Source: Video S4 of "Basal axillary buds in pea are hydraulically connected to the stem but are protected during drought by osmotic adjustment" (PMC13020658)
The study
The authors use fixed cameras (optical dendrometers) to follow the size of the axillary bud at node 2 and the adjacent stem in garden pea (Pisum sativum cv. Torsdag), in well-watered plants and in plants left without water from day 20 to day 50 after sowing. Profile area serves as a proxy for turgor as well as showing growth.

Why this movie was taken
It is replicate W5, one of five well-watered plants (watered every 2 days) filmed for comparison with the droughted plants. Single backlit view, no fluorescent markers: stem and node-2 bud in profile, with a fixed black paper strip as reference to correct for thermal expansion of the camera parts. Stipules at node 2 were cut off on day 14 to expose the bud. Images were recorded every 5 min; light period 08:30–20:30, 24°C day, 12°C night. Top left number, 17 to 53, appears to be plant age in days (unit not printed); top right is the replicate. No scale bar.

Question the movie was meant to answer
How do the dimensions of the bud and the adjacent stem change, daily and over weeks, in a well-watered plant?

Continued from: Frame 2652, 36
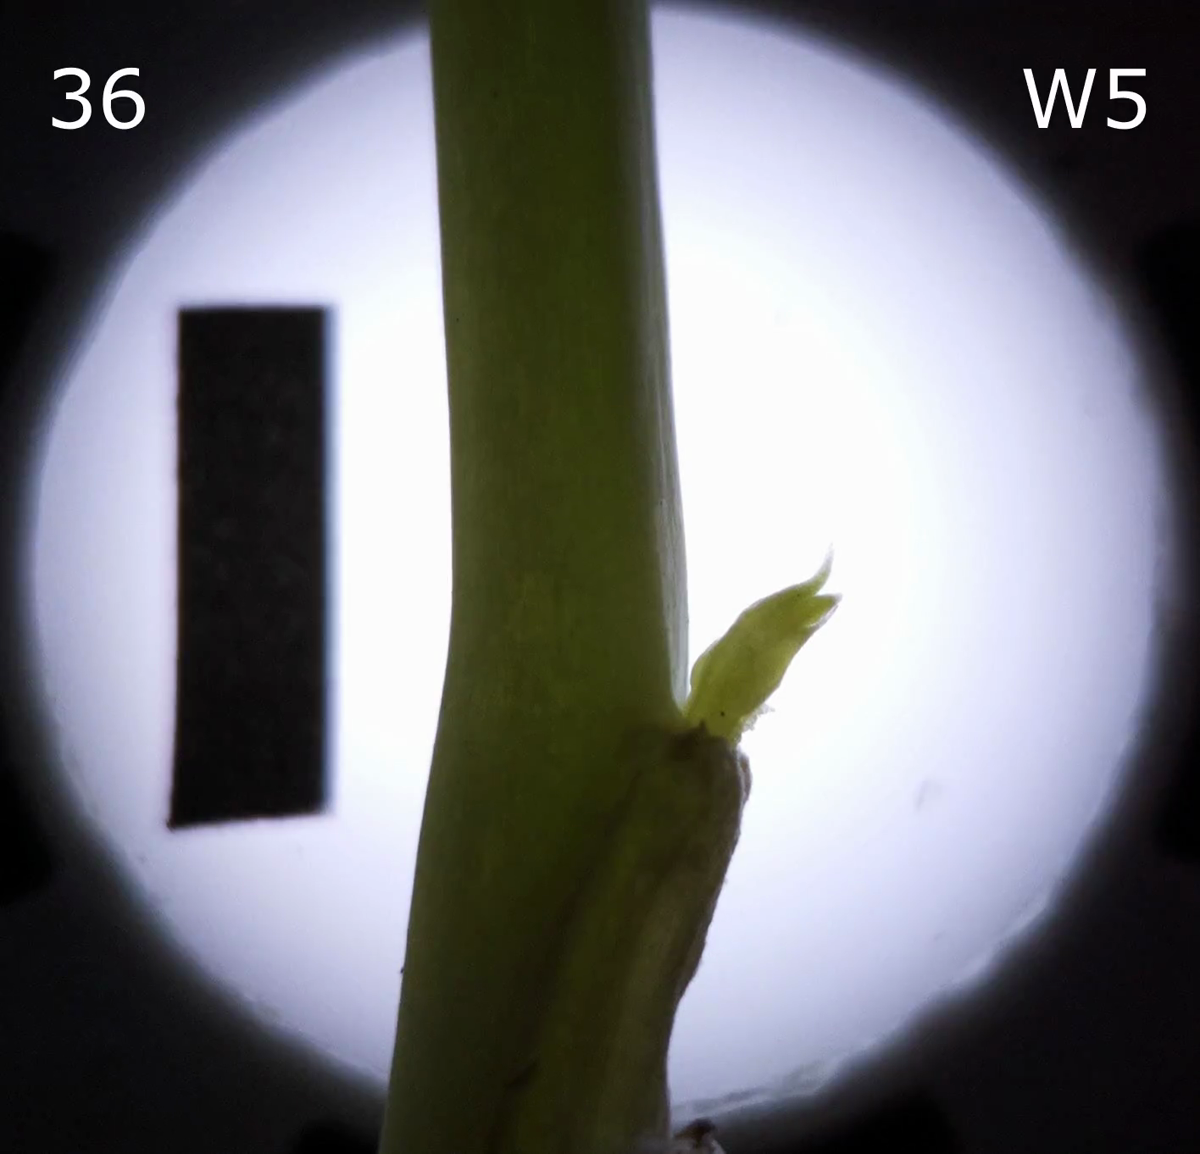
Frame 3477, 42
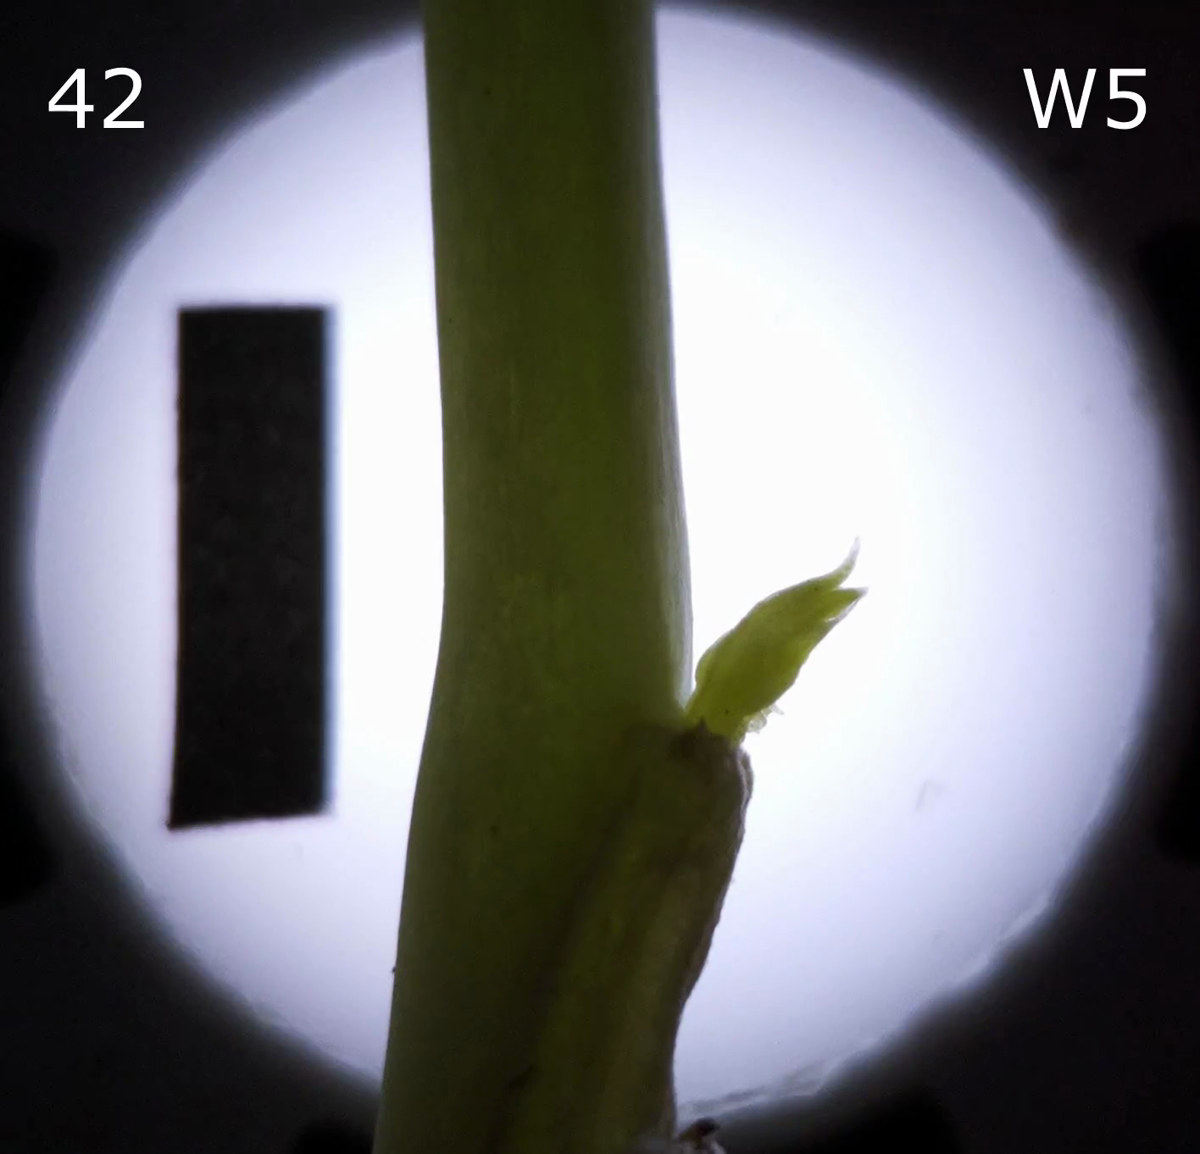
The bud has begun to enlarge measurably, the first clear sign since day 17 that its near-dormancy may be ending. Its tips reach about 10% further from the base than on day 36, and its middle has broadened by about as much. The gain starts as a trace around days 37–38. On days 39 and 40 the bud lengthens by about 2% in each light period and little at night, and by the early hours of day 42 it has added another 4–5%. Warmth and fresh sugar in the light could both favour expansion then. The images labelled day 41 appear to repeat day 40, so the steps at midnight before and after them are not shrinkage or a sudden burst.

A tilt of 3–4° away from the stem contributes to the tips' displacement, but tilt cannot lengthen or broaden the bud. Turgor-driven wall yielding is the likely mechanism. The organs stay folded with no internode emerging, so full outgrowth is not established. Weakening inhibition from an ageing main shoot could be the trigger, but that is a guess.

The stem has also thickened by roughly 5%, faster than before, with both flanks moving outward, which a lean cannot produce. Bud and stem have thus sped up together.

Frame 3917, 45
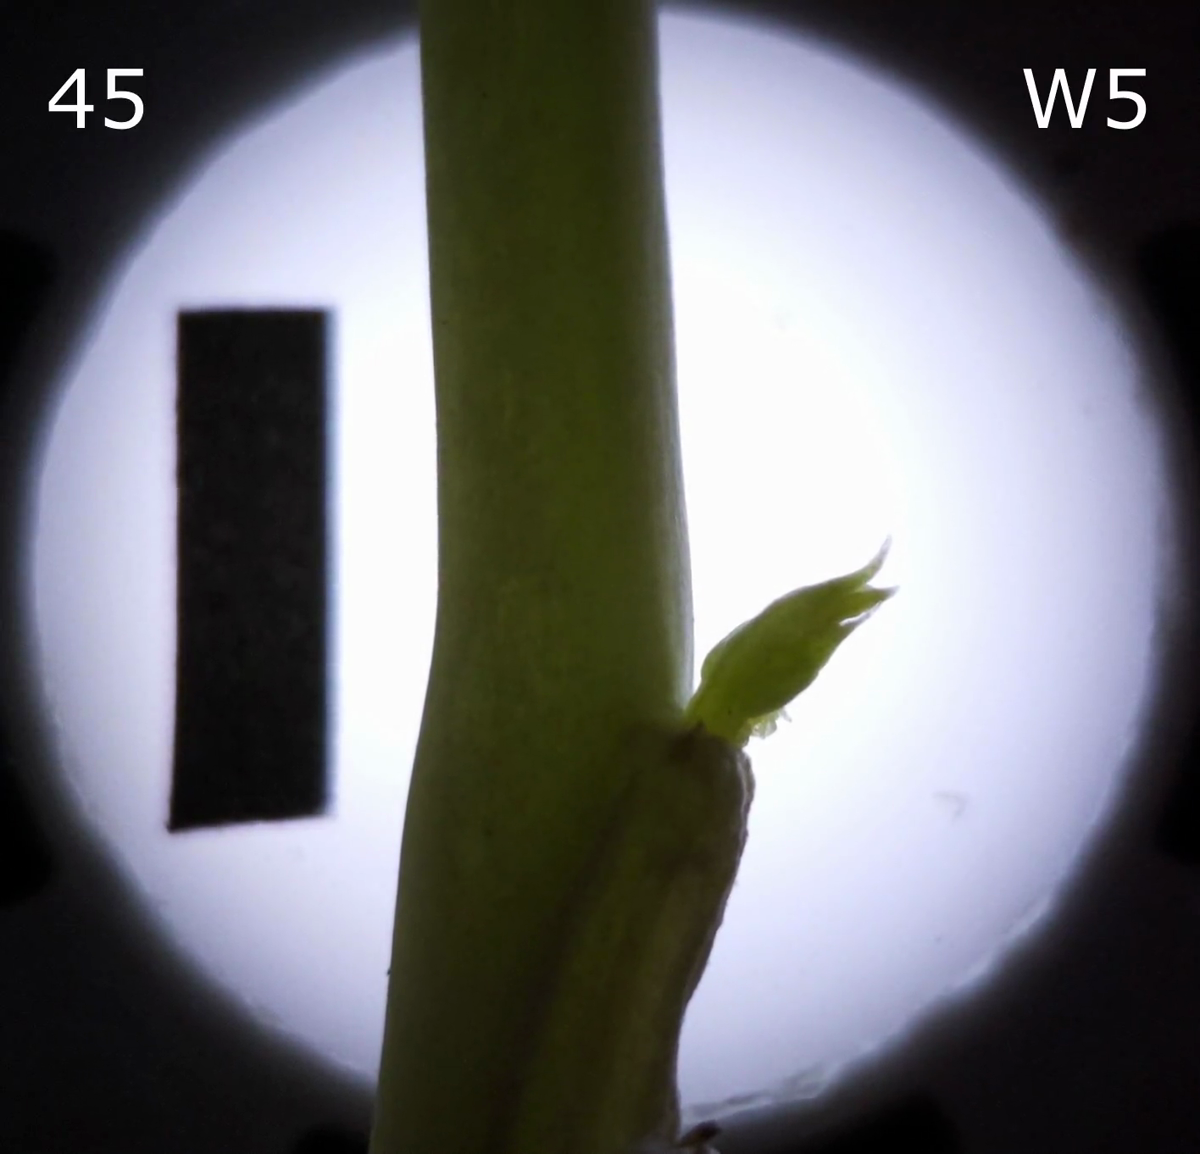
The bud goes through its main burst of growth and then almost stops, so this is still short of a sustained release from inhibition. Its tips reach about 11–12% further from the base than early on day 42, its middle is about 7% broader and its profile about 15% larger. Roughly two thirds of the lengthening comes in the single light period of day 42. Growth slows that night, resumes weakly in the light of day 43 and is over by that evening. The bud then holds its length through the following day–night cycles, which favours irreversible wall yielding over passing water uptake. The bud also tilts about 4° further from the stem.

As it expands, the bud turns from pale yellow-green to a deeper green and passes less light. Thicker tissue accounts for part of this, and new chlorophyll in its young leaves is a likely addition. A narrow gap opens between organs near the lower tip, probably because neighbouring leaf organs expand or bend unequally. No internode or unfolded leaf emerges. Limited expansion under continuing restraint from the main shoot is plausible, but hormone or sugar control cannot be read here.

The stem is about 3% wider, mostly on the flank opposite the bud, and its thickening is beginning to slow.

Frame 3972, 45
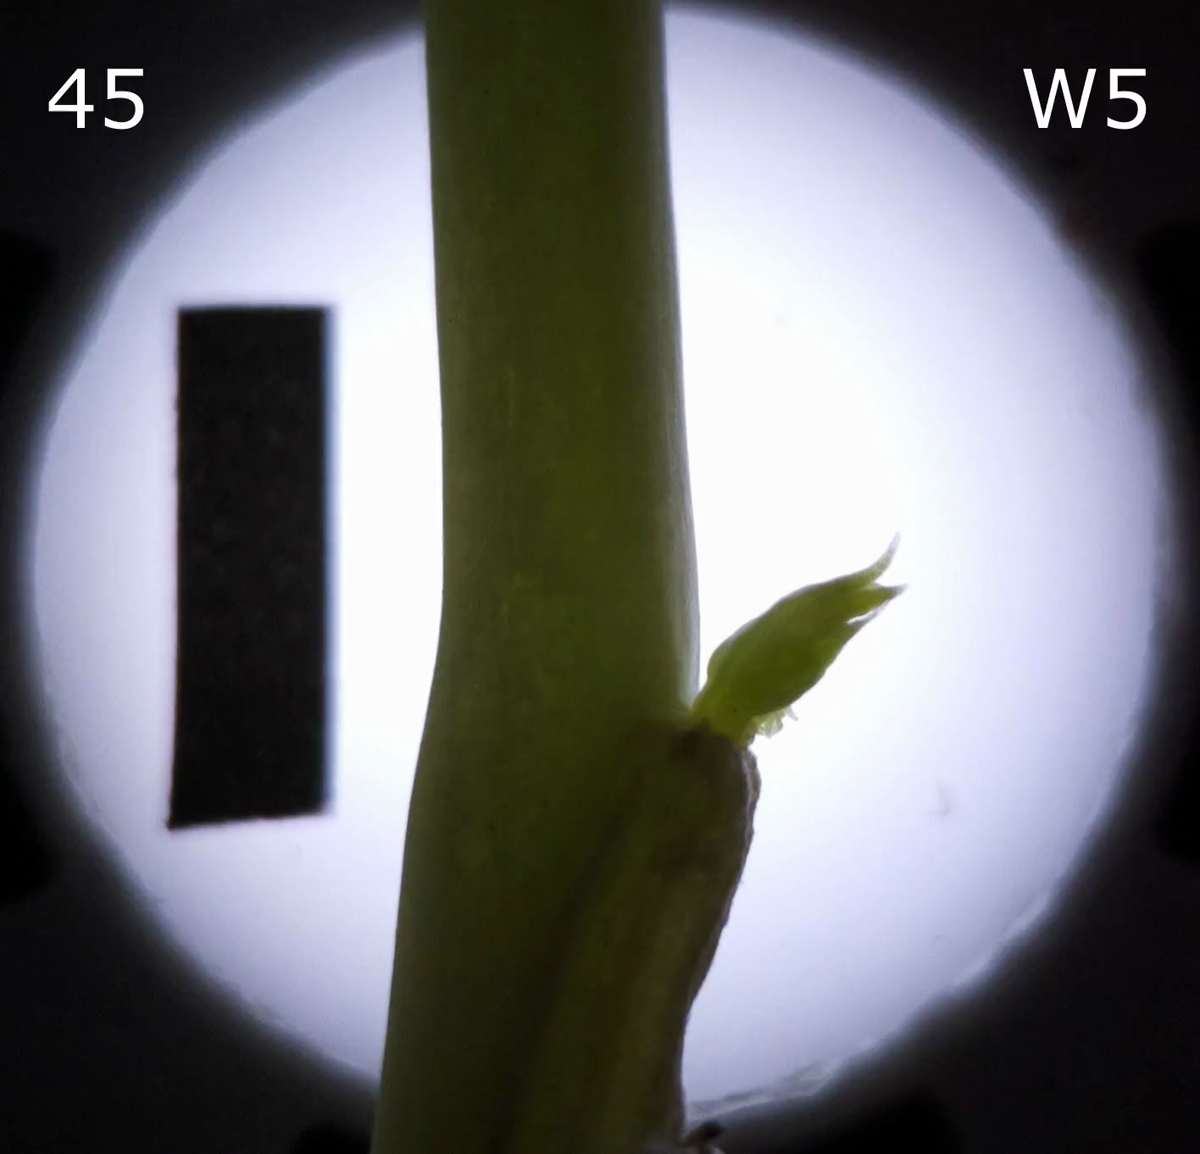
The bud has paused in its lengthening and the stem keeps its water balance through this part of day 45. Bud and stem lean together toward the bud side by about 2–3% of the stem's width, while the reference strip hardly moves. The base-to-tip distance and the spacing of the flanks change by no more than about 1%, so neither growth nor a turgor change can be read by eye. The bud keeps the length it gained earlier and stays unwrinkled, which still favours irreversible expansion over passing water uptake.

A small winged insect, possibly a fungus gnat, rests briefly against the dried stipule base and then leaves. The living tissue shows no visible damage or response.

The mark on the outer flank below the node disappears early in the interval. It may have detached or rotated out of profile, so my earlier use of such a blemish as evidence against stem rotation is less secure.

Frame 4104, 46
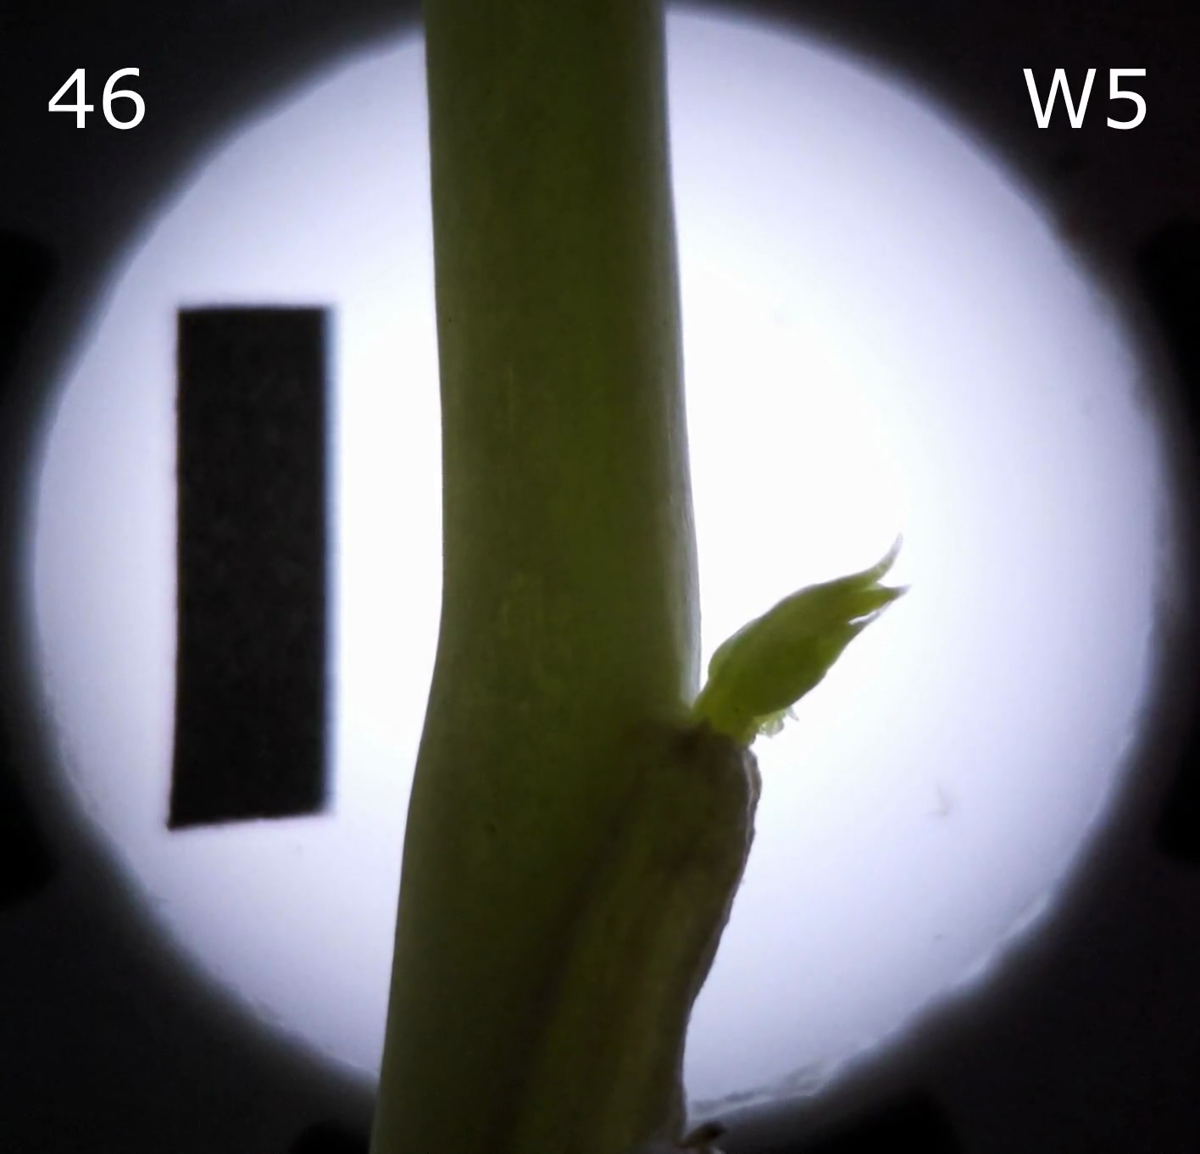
The bud remains almost paused from day 45 into day 46, and the stem holds its water balance. The lower bud tip ends about 1% of the bud's length further out, while the upper tip, base and stem edge at the node barely move. That is at the limit of reading by eye, so it could be a trace of cell expansion in one leaf organ, a slight bend or a little water uptake, and it does not establish renewed growth.

The bud keeps the length it gained between days 36 and 45, with no shrinkage or wrinkling, which adds some support for irreversible wall yielding over stored water. The gap between the organs near the tip hardly widens and no internode emerges, so the bud is still short of full outgrowth. The stem flanks keep their spacing, consistent with xylem supply matching transpiration, though a swing of about a percent could be hidden.

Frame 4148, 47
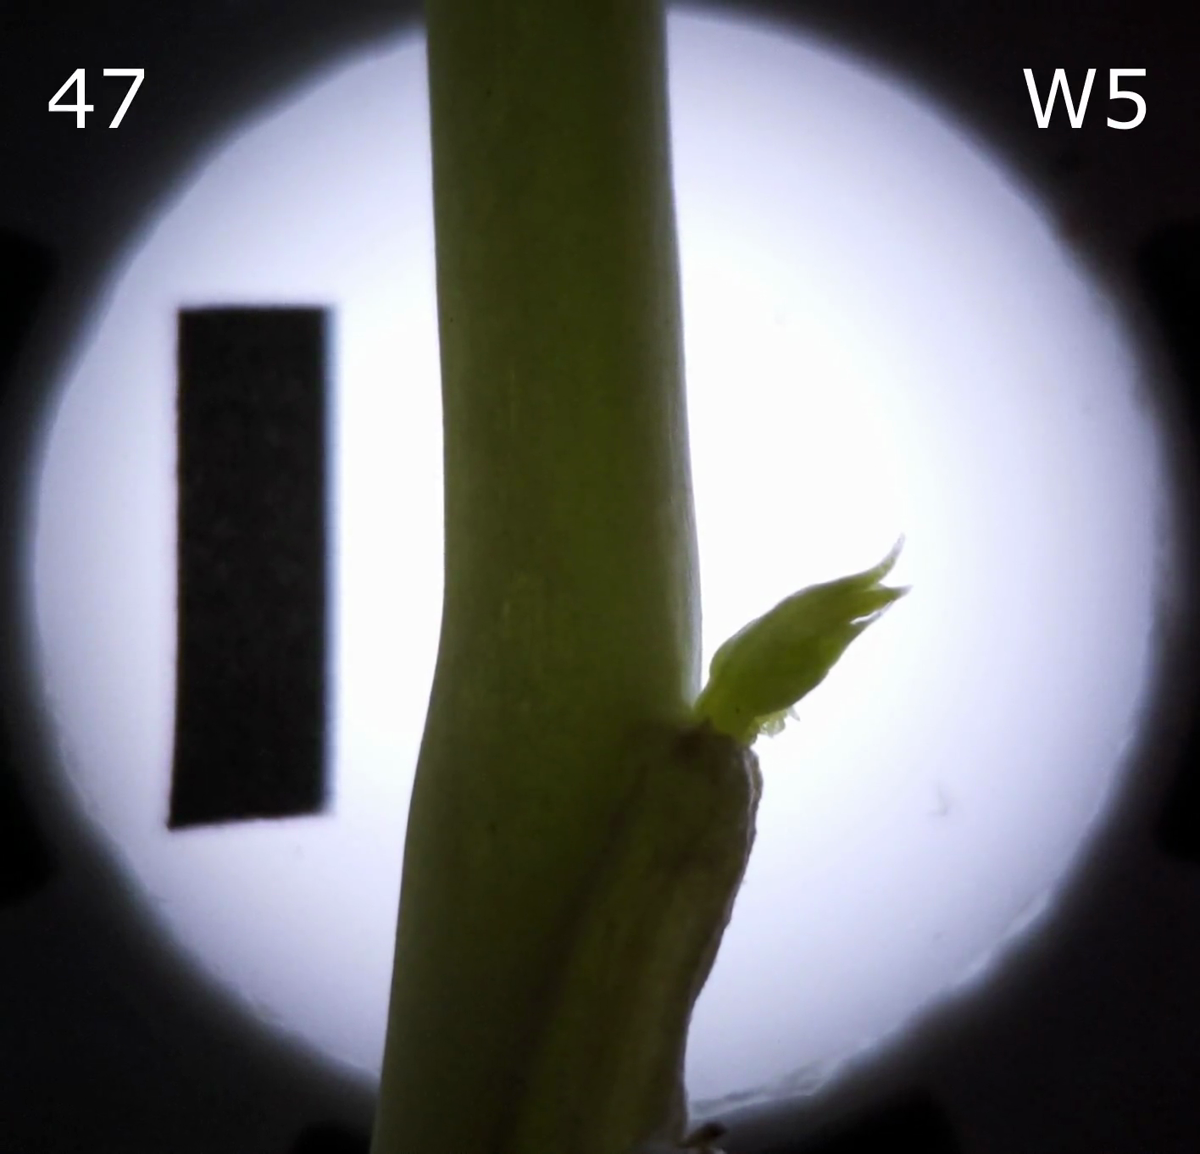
The bud's lengthening remains paused as the plant passes from day 46 to day 47, and the stem keeps its water balance. Stem, bud and cut stipule base shift together toward the bud side by about 1% of the stem's width or less, and the reference strip accounts for part of that, so only a trace of sway is left. The bud's base-to-tip distance and the spacing of the stem flanks are unchanged by eye.

The slight outward step of the lower bud tip seen in the last interval does not continue, so it was not the start of renewed growth. If the day count turns over at midnight, this interval falls in the dark, when pea tissues generally refill as transpiration drops. No swelling is visible, probably because this watered plant had little deficit to make up, although a change of about a percent could be hidden. The bud's organs stay unwrinkled, with no emerging internode.

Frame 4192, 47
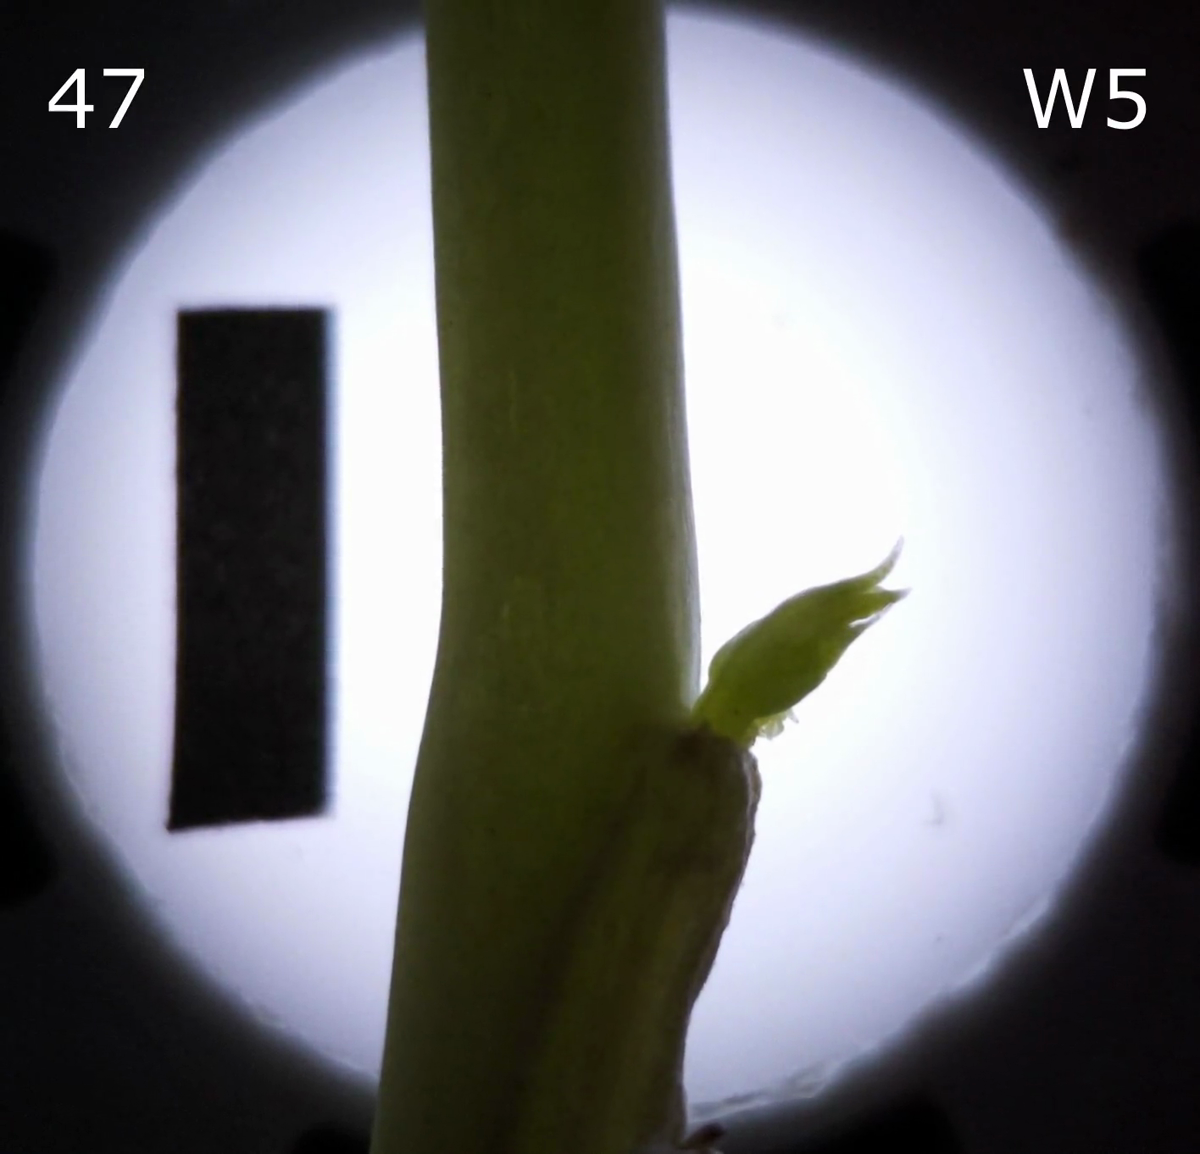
The plant passes from night into the light of day 47 with no growth in bud or stem and, at most, a trace of water loss from the bud. If the day count turns over at midnight, the interval runs from about 04:00 to noon, across the 08:30 switch to warm, lit conditions. The bud's base-to-tip distance and the spacing of the stem flanks change by less than 0.5%, but the bud's profile ends about 1% smaller. One such step is close to the limit of measurement. It does match the bud's average pattern on earlier days, when its profile is about 1% smaller in mid-light than late at night, as expected if transpiration draws a little water from living cells each day and they refill in the dark.

The bud still keeps the length it gained between days 36 and 45, and its organs stay unwrinkled. This again fits wall yielding that has stopped for now, with only a small reversible swing on top. The gap between the organs near the tip does not widen and no internode emerges, so the bud is paused short of outgrowth. The steady stem makes water shortage an unlikely reason for the pause. Renewed inhibition or limited sugar supply is possible, but neither can be seen here.

